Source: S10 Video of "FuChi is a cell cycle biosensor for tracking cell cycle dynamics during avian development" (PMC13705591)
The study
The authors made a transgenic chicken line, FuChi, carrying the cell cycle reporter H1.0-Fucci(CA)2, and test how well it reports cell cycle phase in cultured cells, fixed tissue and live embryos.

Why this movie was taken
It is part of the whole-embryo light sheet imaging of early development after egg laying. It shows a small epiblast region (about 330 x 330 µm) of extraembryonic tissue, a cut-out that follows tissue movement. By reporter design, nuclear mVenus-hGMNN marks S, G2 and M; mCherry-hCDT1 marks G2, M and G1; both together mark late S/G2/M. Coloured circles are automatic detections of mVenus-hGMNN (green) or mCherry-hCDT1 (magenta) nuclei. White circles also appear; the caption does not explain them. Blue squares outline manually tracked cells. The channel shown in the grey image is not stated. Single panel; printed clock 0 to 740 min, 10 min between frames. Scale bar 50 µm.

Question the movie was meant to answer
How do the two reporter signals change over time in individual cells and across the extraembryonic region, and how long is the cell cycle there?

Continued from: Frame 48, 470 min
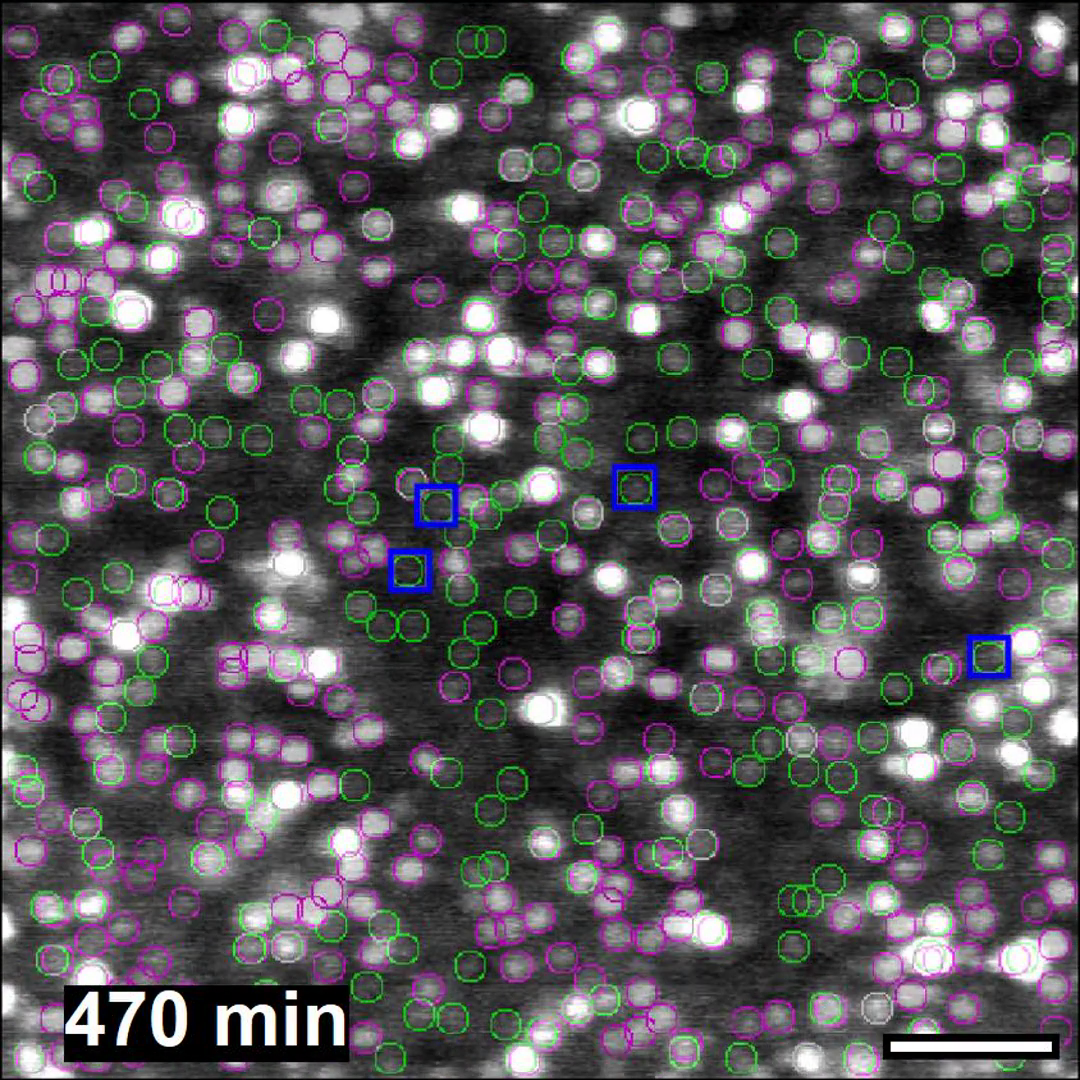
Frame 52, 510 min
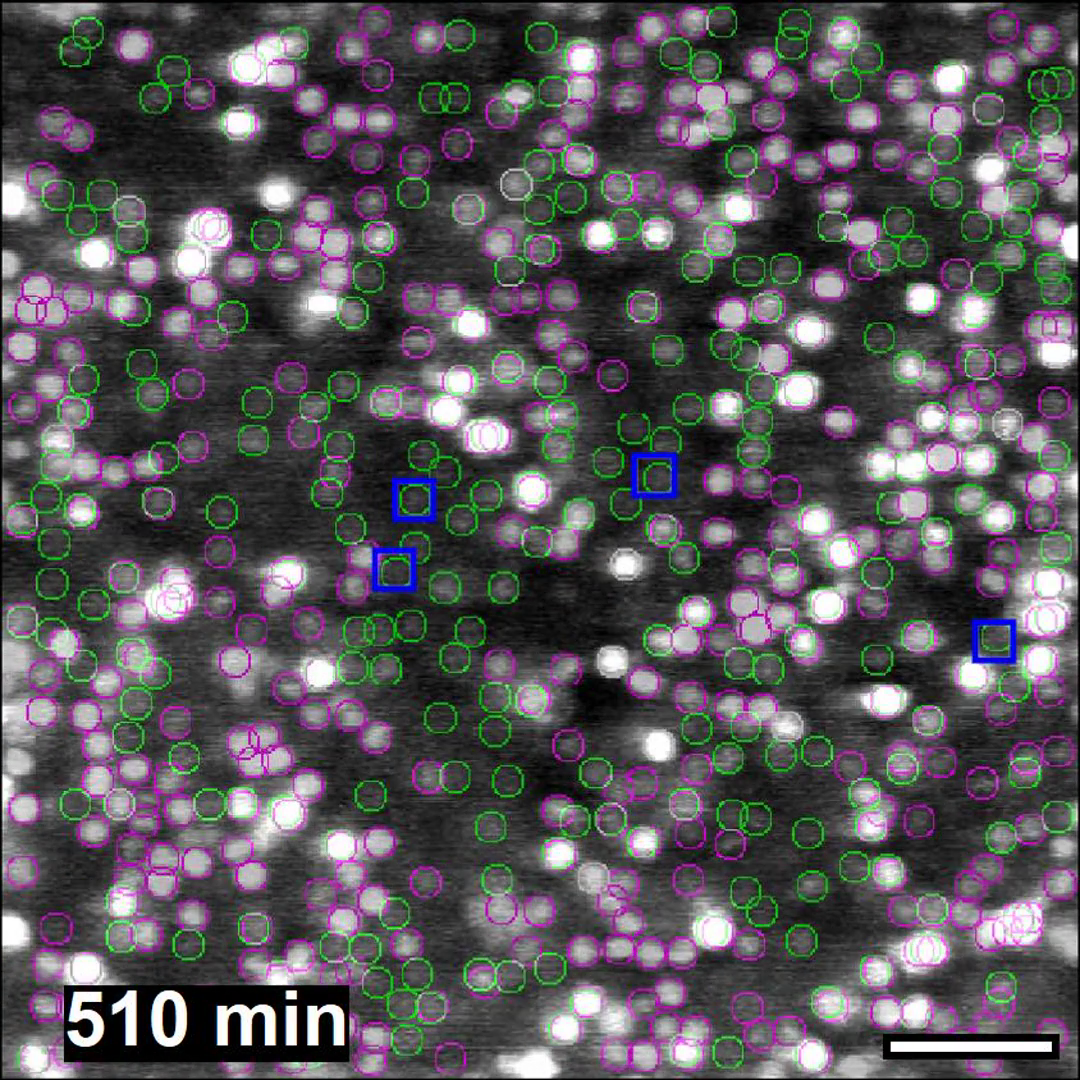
The cluster that dimmed around 460 to 470 min now probably emerges from mitosis into G1. Between the uppermost and rightmost tracked cells, double-positive nuclei give way to a close group of mCherry-only nuclei from 490 min, and several brighten by 500 to 510 min. This repeats the recovery seen in the followed daughters and supports my mitotic reading, although crowding prevents me from assigning each pair to a mother. Below the centre-left sisters, another bright nucleus becomes diffuse by 510 min while keeping both detections, probably entering mitosis.

All four boxed cells are now mVenus-only, so mVenus-hGMNN has probably risen clear of threshold; the rightmost cell's earlier lapses fit weak signal rather than a cycle change. None regains mCherry-hCDT1, so the centre-left sisters' cycle exceeds about 410 min, with at least 270 min since G1 exit. Many neighbours are also mVenus-only, suggesting local partial synchrony, perhaps inherited from the earlier clustered divisions.

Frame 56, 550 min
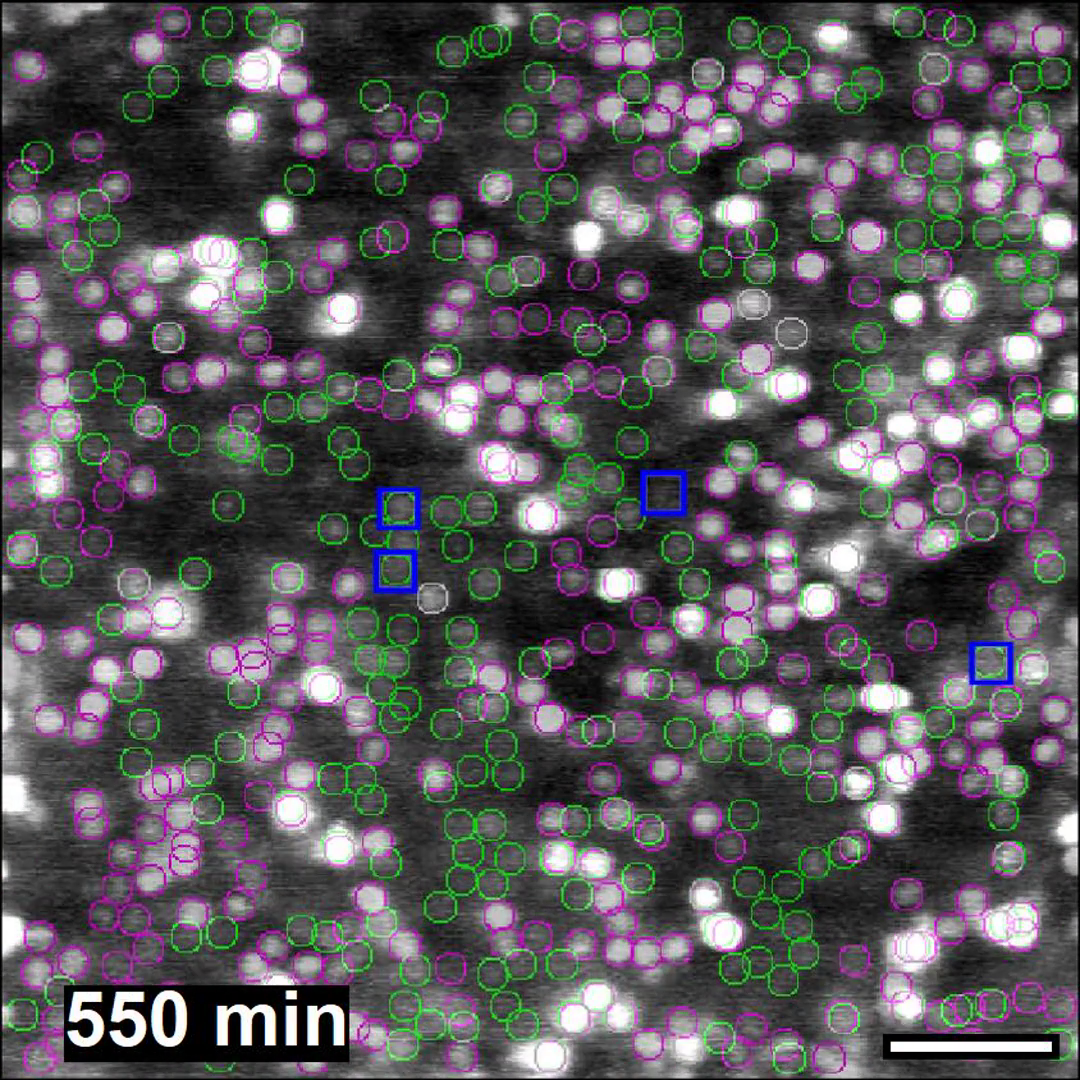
Another local group of cells, beside the rightmost tracked cell, probably passes through mitosis one after another. Its upper bright nuclei dim sharply between 510 and 520 min, and mCherry-only nuclei occupy that area by 540 to 550 min, as expected for new G1 cells. Two bright nuclei flanking the tracked cell fade later, by about 530 to 540 min, and still carry both detections at 550 min, probably before APC/C clears mVenus-hGMNN. Close neighbours therefore divide within tens of minutes of each other, supporting partial local synchrony, although daughters cannot be paired with mothers.

The tracked cells remain in S phase. The centre-left sisters and the rightmost cell stay mVenus-only, while the uppermost daughter loses its detection at 550 min, so I was too quick to place all four clear of threshold. None regains mCherry-hCDT1; the centre-left cycle now exceeds about 450 min. Around and below these sisters, mVenus-only nuclei form a broad group, probably cells at a similar stage.

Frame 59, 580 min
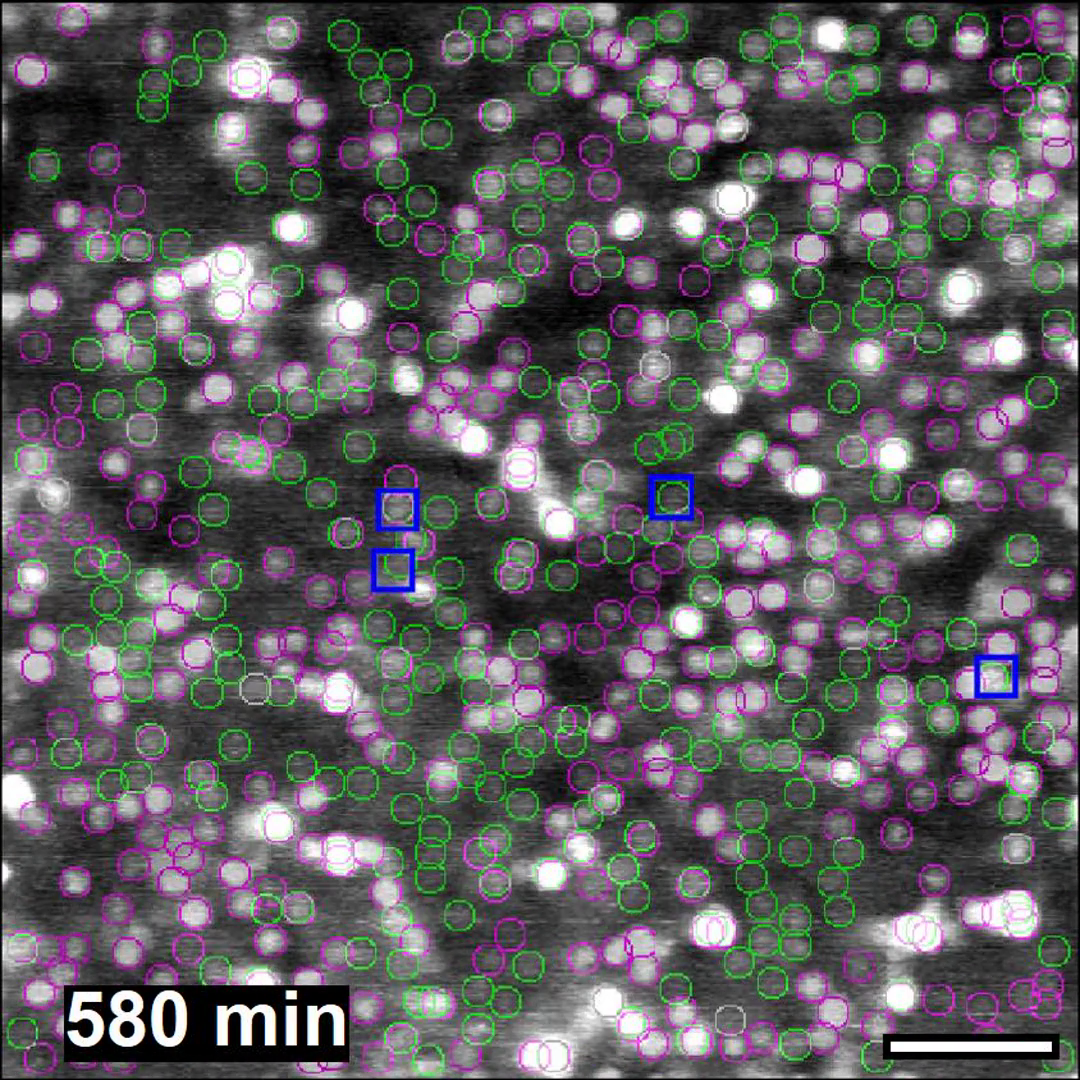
Another group of cells, between the uppermost tracked cell and the tissue edge beyond it, passes through mitosis and refills G1. Several very bright nuclei dim between 550 and 570 min, most of them in the second ten minutes, while others close by stay bright and sharp, which argues against defocus. mCherry-only nuclei occupy much of this area by 570 to 580 min, as expected once APC/C has cleared mVenus-hGMNN from new daughters. One nucleus further toward the uppermost tracked cell fades only at 580 min, so the cells divide in a staggered cluster, not all at once.

The uppermost daughter regains mVenus-only detection from 560 min onward, so its lapse at 550 min was probably threshold flicker. The upper centre-left sister becomes double-positive at 580 min, the first tracked cell in which mCherry-hCDT1 is clearly detected again, as expected when CUL4-Ddb1 activity falls late in S; its sister is still mVenus-only. The rightmost nucleus also brightens at 570 to 580 min, probably late-S build-up, although neighbours crowd it. The centre-left sisters have not divided, so their cycle now exceeds about 480 min, with roughly 340 min since G1 exit.

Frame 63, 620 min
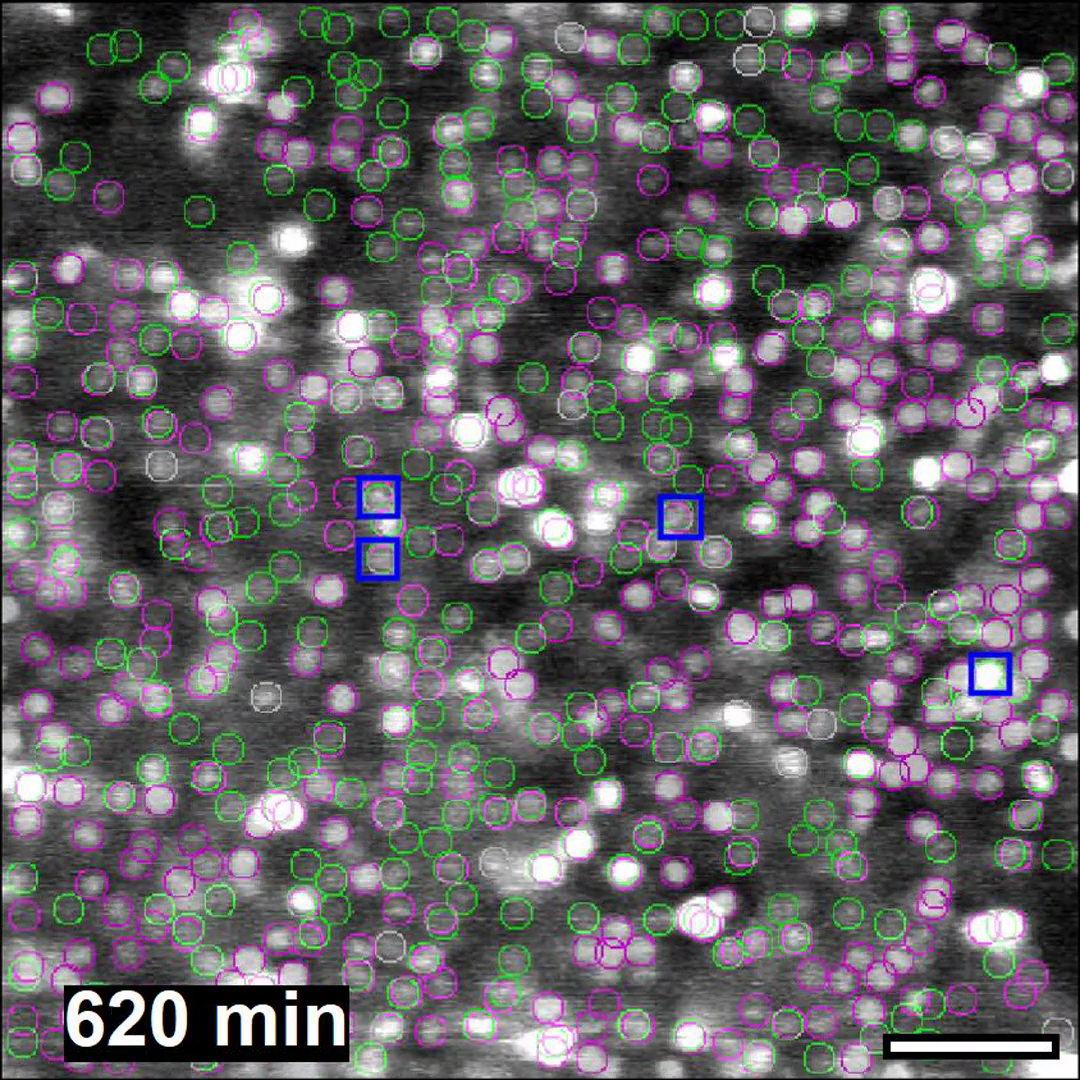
All the tracked cells have now moved from S phase into late S/G2, as mCherry-hCDT1 returns to nuclei still carrying mVenus-hGMNN. The lower centre-left sister becomes double-positive by 600 min, about 20 min after its sister, and both strengthen to 620 min. The remaining uppermost daughter goes from mVenus-only at 590 min to both detections, with brighter nuclear signal, from 600 min. The rightmost nucleus is very bright by 590 to 600 min and stays compact to 620 min, so my suspected late-S build-up is more likely than neighbour crowding alone. Falling CUL4-Ddb1 activity would explain this return, roughly 320 to 370 min after mCherry was lost, implying a long S phase compared with the two-hour-plus G1.

None has divided, so the centre-left cycle exceeds about 520 min. Above the uppermost cell, several bright nuclei fade one after another between 580 and 600 min and mCherry-only nuclei become common nearby, consistent with further staggered mitoses.

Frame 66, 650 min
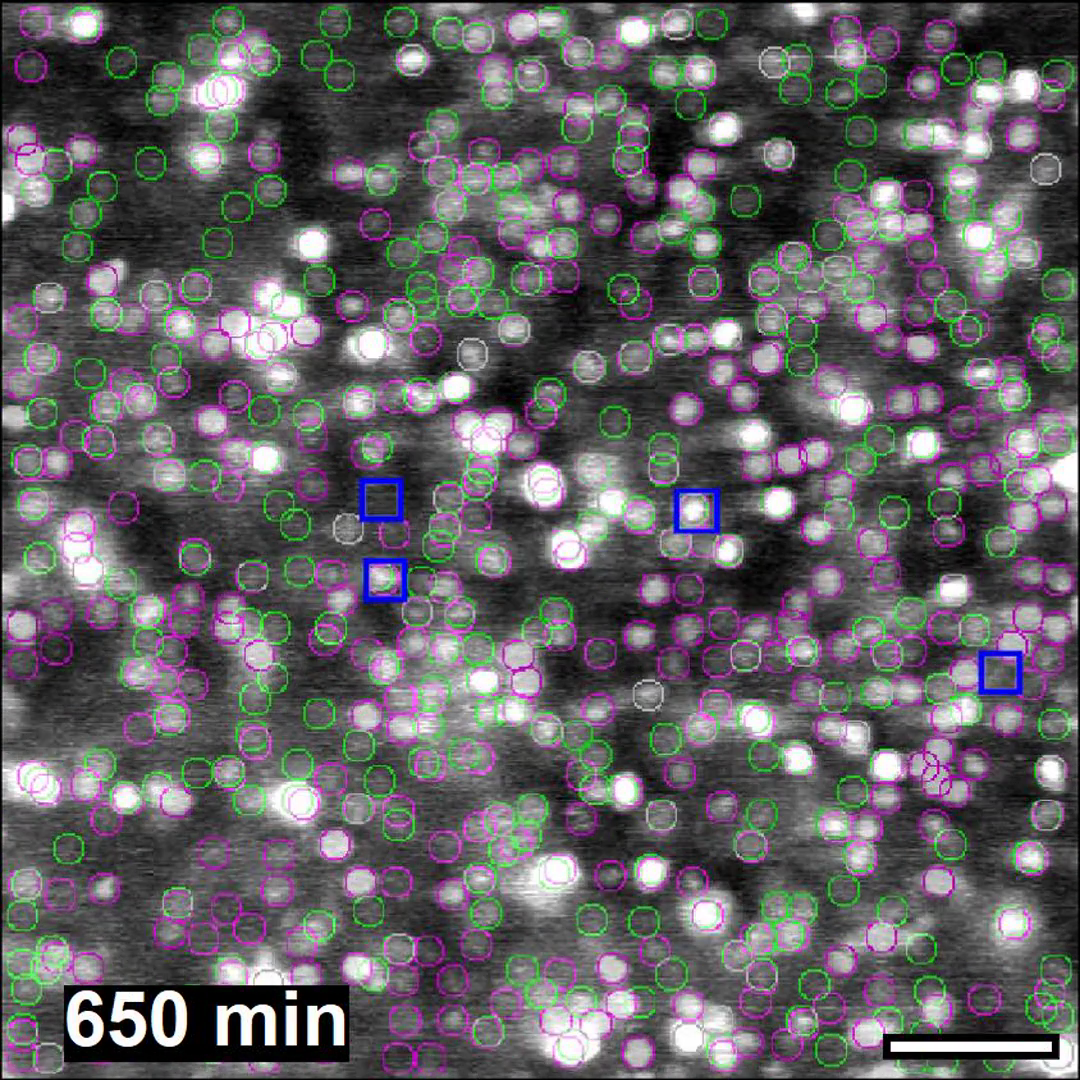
Two of the tracked cells are probably in their second mitosis, bringing the full cycle within reach. The upper centre-left sister still carries strong nuclear reporter at 630 min and is dark and undetected from 640 min. The rightmost nucleus stays very bright through 640 min and fades abruptly at 650 min. Both losses fit dispersal at nuclear envelope breakdown, although no daughters are marked yet and a depth change is possible, especially for the upper sister, which also loses both detections at once. Each had been double-positive for only about 60 to 70 min.

Measured from the fade of each mother to the fade of its daughter, both families give about 550 to 560 min, a provisional cycle of roughly 9 h. The lower centre-left sister stays double-positive, so sisters remain offset. The uppermost daughter, born later, brightens strongly by 650 min and is probably in late S/G2.

The marked centre-left positions separate again, from about 20 to 25 µm, consistent with renewed local rearrangement. The wider sheet stays asynchronous.

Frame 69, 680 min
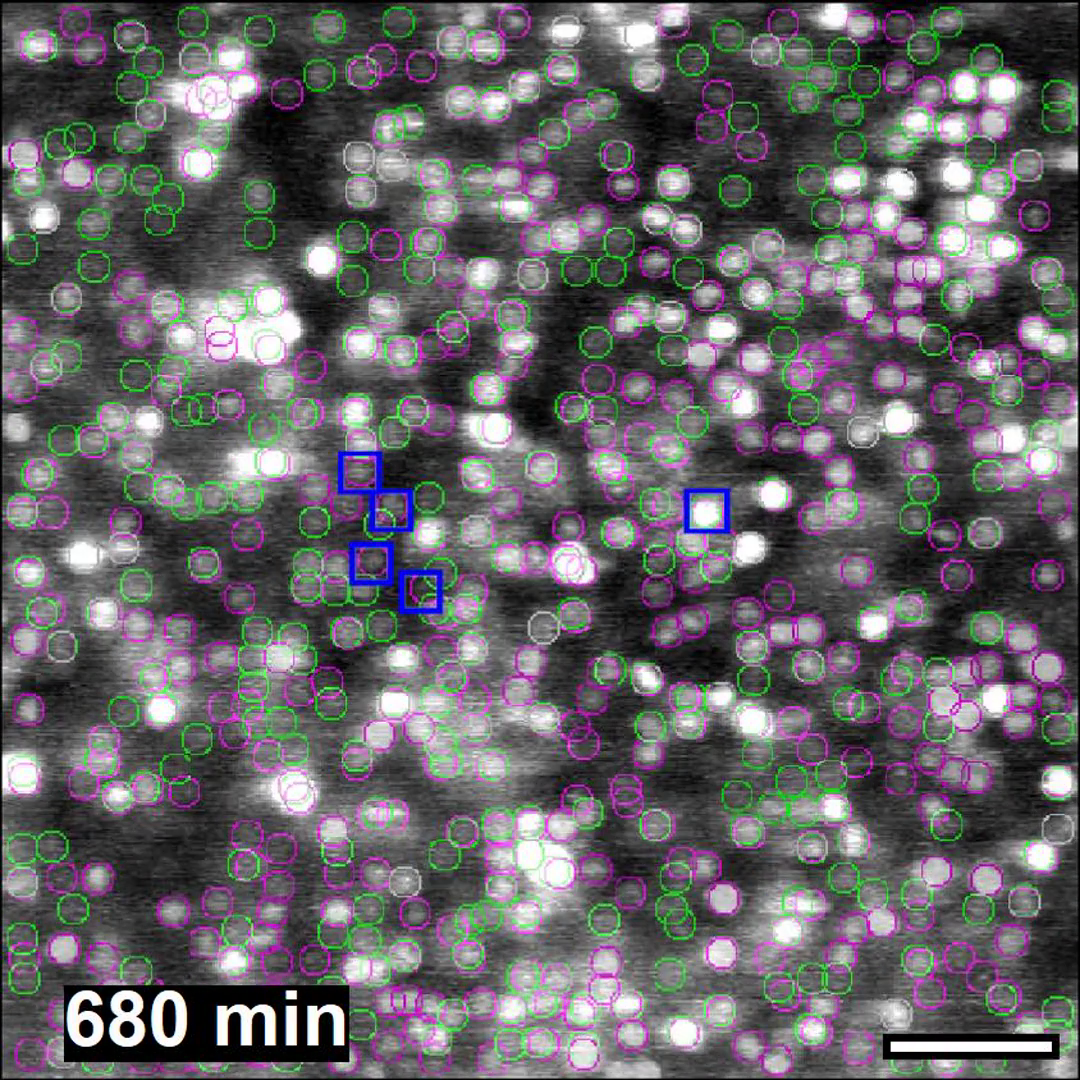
Three tracked cells complete their second mitosis, closing the cycle from division to division. The upper centre-left sister, dark at 650 min, is marked as two daughters about 14 µm apart at 660 min. The lower sister fades by 660 min and has two marked daughters at 670 min, as does the rightmost cell, whose pair is no longer marked at 680 min. The four centre-left daughters look dim with mCherry-only detections at 680 min, as expected for new G1 cells after APC/C destroys mVenus-hGMNN.

The cycles last about 560 and 570 min for the centre-left sisters and 550 min for the rightmost cell, each with ten-minute sampling error, or about 9.2 to 9.5 h. G1 took a little over 2 h, leaving roughly 7 h for S/G2/M. The sisters divide only ten minutes apart, so their much larger offset in mVenus detection probably reflected threshold more than cycle timing.

The uppermost daughter remains very bright and undivided, so its cycle exceeds 530 min.

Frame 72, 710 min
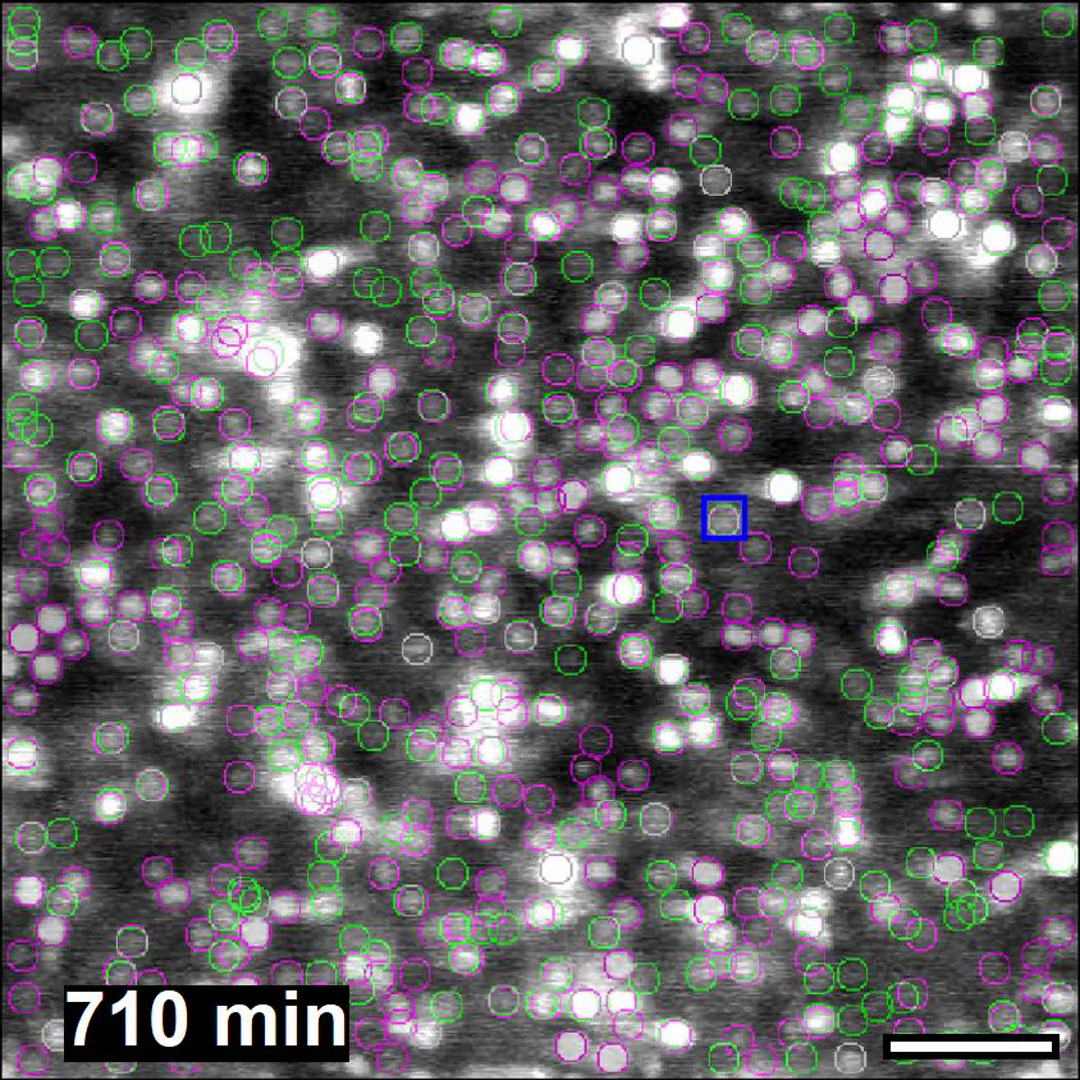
The last tracked lineage now probably enters its second mitosis. The uppermost daughter stays very bright and compact through 700 min, then fades within one ten-minute interval while keeping both detections at 710 min. This again fits reporters dispersing at nuclear envelope breakdown before APC/C clears mVenus-hGMNN. A bright neighbour stays sharp, so defocus is unlikely, but no daughters are marked yet.

The mother faded at about 130 min, so this cycle would last about 580 min, or 9.7 h, close to the other families' 9.2 to 9.5 h. It had been double-positive since about 600 min, so its late S/G2 state lasted roughly 110 min.

A second bright neighbour dims by 690 min, and two mCherry-only nuclei about 15 µm apart lie there by 710 min, probably its G1 daughters. Close neighbours therefore still divide within tens of minutes of each other. The centre-left daughters are no longer marked, so their second G1 cannot be timed.

